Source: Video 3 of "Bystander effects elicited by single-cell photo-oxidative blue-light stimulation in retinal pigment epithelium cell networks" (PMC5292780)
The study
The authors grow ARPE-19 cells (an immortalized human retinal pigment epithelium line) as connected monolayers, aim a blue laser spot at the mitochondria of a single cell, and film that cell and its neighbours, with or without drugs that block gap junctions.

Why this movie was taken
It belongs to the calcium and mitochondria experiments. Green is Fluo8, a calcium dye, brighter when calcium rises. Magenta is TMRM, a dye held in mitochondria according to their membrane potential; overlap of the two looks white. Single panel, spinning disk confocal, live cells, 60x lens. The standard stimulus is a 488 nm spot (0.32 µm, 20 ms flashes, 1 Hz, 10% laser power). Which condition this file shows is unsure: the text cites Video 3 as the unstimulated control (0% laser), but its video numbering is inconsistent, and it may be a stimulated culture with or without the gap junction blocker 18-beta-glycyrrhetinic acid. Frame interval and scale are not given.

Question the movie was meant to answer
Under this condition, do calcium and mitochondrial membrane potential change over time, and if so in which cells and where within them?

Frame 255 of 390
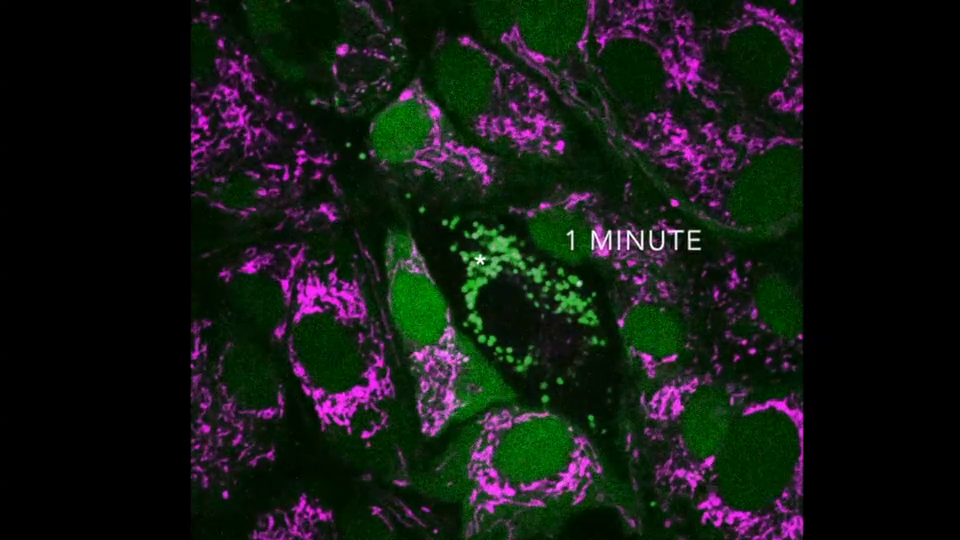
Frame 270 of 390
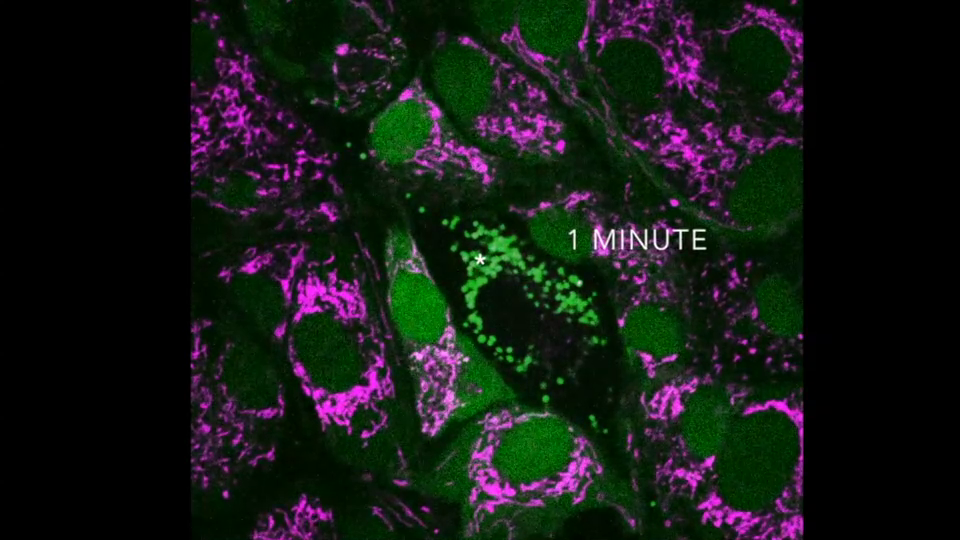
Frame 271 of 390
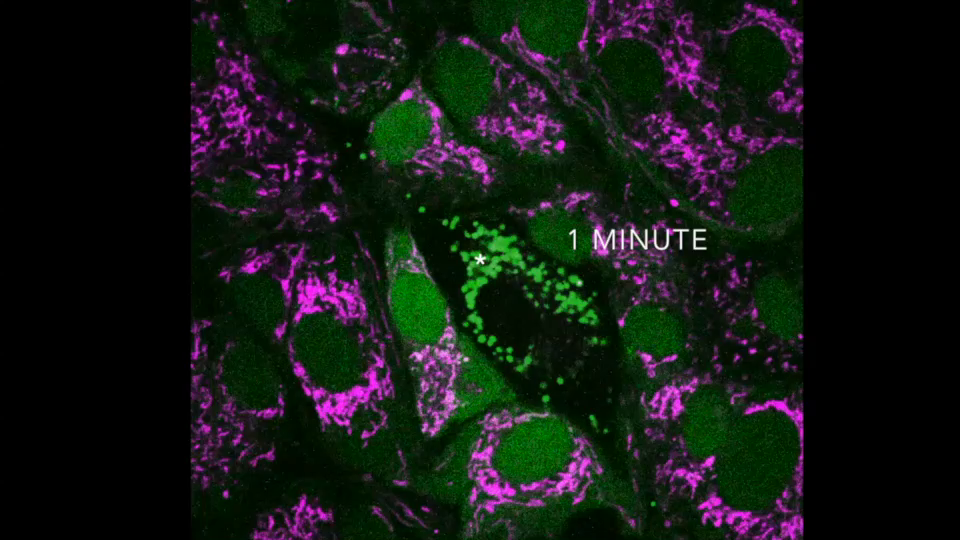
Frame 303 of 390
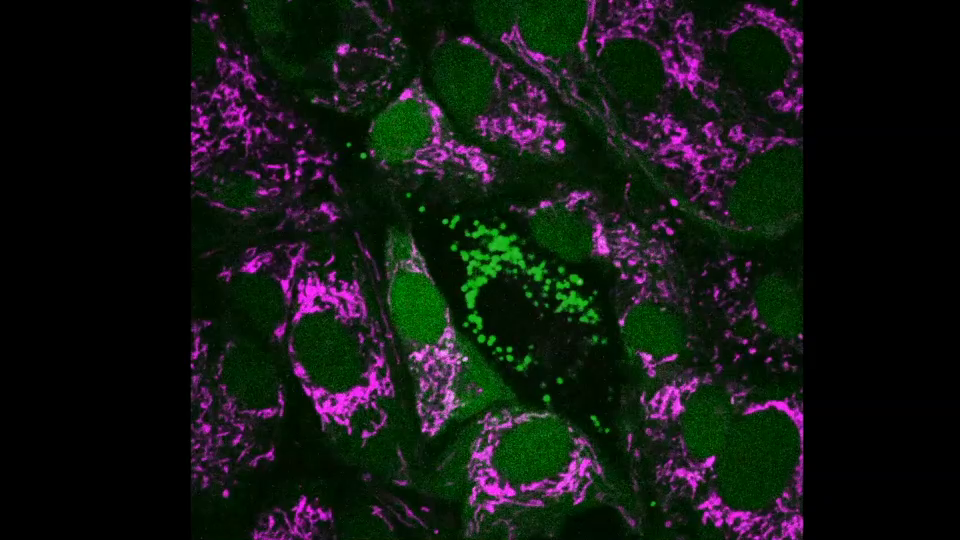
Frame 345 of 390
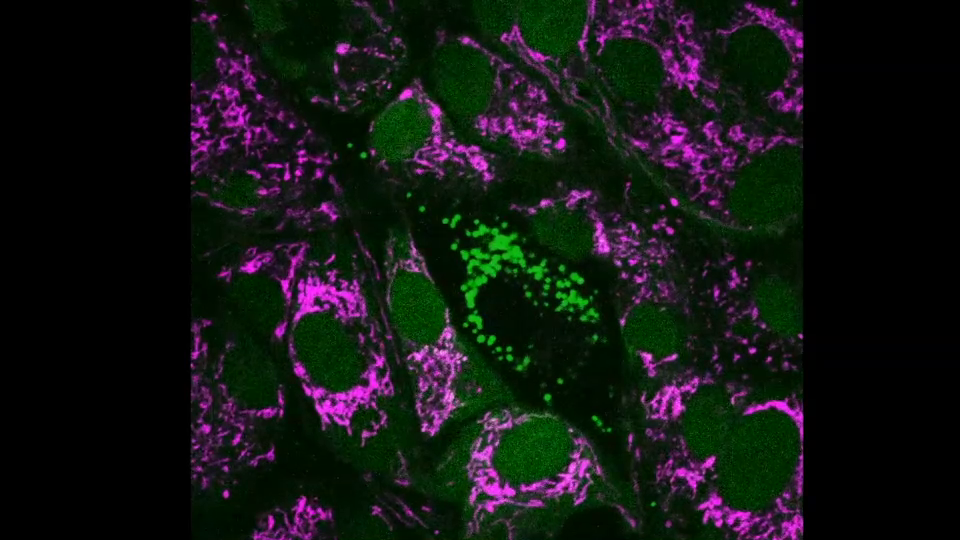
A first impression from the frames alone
One tubule in a neighbour, facing the injured cell, gains Fluo8 and then loses TMRM while the rest is spared. Frames: the border-facing tubule moves from TMRM to mixed signal around 255-270 and to mostly Fluo8 by 345-390, while the rest of that cell's mitochondria stay TMRM-bright and its nuclear Fluo8 falls. Inference: a short-range injury signal such as oxidant, or calcium entering at the contact, may cross the border and harm only the nearest mitochondrion. This would be a subcellular bystander effect. A single tubule and possible focus change limit confidence.

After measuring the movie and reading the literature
One neighbour mitochondrion facing an injury fails early
Beside one laser-injured cell, a single mitochondrial tubule facing the injury gained calcium dye and lost most of its charge dye while most of that cell was spared, but whether the facing position is the cause is untested and a similar-looking filament lies on the cell's far side.

A blue laser spot injures one retinal pigment epithelial cell; the cell below it answers with a slow calcium rise. Does that neighbour lose its mitochondria from the injured border inward? The decisive tests (z-stacks, a marker independent of potential, catalase, gap junction or ATP-receptor block) do not exist for this tubule, so cause is untested.

The event is real, in one tubule of one cell in one movie. Its TMRM falls from about 148 to 44 while Fluo8 climbs to 114 near frame 270; the far side of the cell holds its TMRM. The right flank loses about a third and the left about a tenth, so the rest is not fully spared. The green line stays sharp and still as red fades, against drift, bleaching and simple defocus.

Does position matter? The evidence is split. For: in this cell Fluo8 gain and TMRM loss are graded towards the injury, and the left neighbour, the other strong calcium responder, has the same weaker direction. That is 2 of 2 strong responders, but both border one injury and image tiles are not independent. Against: combined Fluo8 gain and strong TMRM loss on a facing edge occurs in 1 of 6 neighbours boxed; three others keep facing TMRM at 0.96-0.99, and one away-facing string falls to 0.59. The upper neighbour shows a TMRM trend without Fluo8 gain, so edge movement can mimic part of it. The authors' snapshot shows a green, TMRM-poor filament on the far side of the same cell, though without a time course. Figure 4a at 12 min, the same field, shows whitening around most of this cell. The claim that only the nearest mitochondrion is harmed is therefore doubtful.

My reading is uneven calcium loading and depolarization after a cell-wide rise, with a possible extra contribution from the border. The calcium step as cause is inference: it fits the source paper's sequence, but in endothelial cells touched by bubbles, potential fell even with the calcium response blocked.

The paper reports neighbour calcium uptake and depolarization at cell level and pictures this cell, without comment on position. Bystander melanoma cells show mitochondrial calcium uptake delayed with distance between cells. What is left as new is the position of one early-failing tubule and a weak facing bias in two cells. The one other two-dye movie shows no such tubule by eye, but probably carries a blocker. The movie is plainly stimulated, so the text's label of unstimulated control is wrong.

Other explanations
1. Short-range oxidant or calcium arriving from the border, adding to the cell-wide rise (about 0.2). For: facing bias in 2 of 2 responders. Against: only 1 of 6 neighbours boxed shows combined Fluo8 gain and strong TMRM loss on a facing edge; facing boxes of the left, lower-right and upper neighbours keep TMRM at 0.96-0.99 and the upper-right block 0.88, while the upper-right cell's AWAY string falls to 0.59. The right neighbour's facing edge falls to 0.59 but with no Fluo8 gain (49 to 49), and may be movement. The TMRM distance trend also appears without Fluo8 gain in the upper neighbour (0.43 with dFluo8 +0.18), so the trend alone may be edge movement. The far-side filament speaks against harm to only the nearest mitochondrion. 2. Focus or movement, about 0.05: green stays sharp and in place, but a local tilt is not excluded. 3. Bleed-through or compression, about 0.05: green rises as red falls and the same cell's far side does not change.

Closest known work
Nearest: PMC5292780 (source, opened): same field, calcium uptake then depolarization in neighbours at cell level; what is left is the position of one early-failing tubule. PMC6829494 (passages opened): focal photosensitizer activation in one B16-F10 cell, mitochondrial calcium uptake in bystander cells delayed with distance between cells; the passages read give no gradient within a cell. PMC3473031 (passages opened): bubble contact gives calcium rise then TMRM loss in 15 of 17 endothelial cells, and a calcium blocker did not prevent depolarization, which weakens calcium as the assumed cause; mitochondria pooled per cell. PMC9647522 (not opened): calcium-induced depolarization, general mechanism. Four searches showed no border-selective case; this is a limited search.

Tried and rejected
Whole-field distance tiles: near median 0.68, not used, because near tiles include the stimulated cell's own mitochondria. Pixel ratio map: motile mitochondria give scattered losses. Far-side failing tubule inside the movie crop: none clear; seen only in the snapshot. My first version said the border reading was not supported; per-cell boxes and gradients went partly against that, so it is now cannot tell.

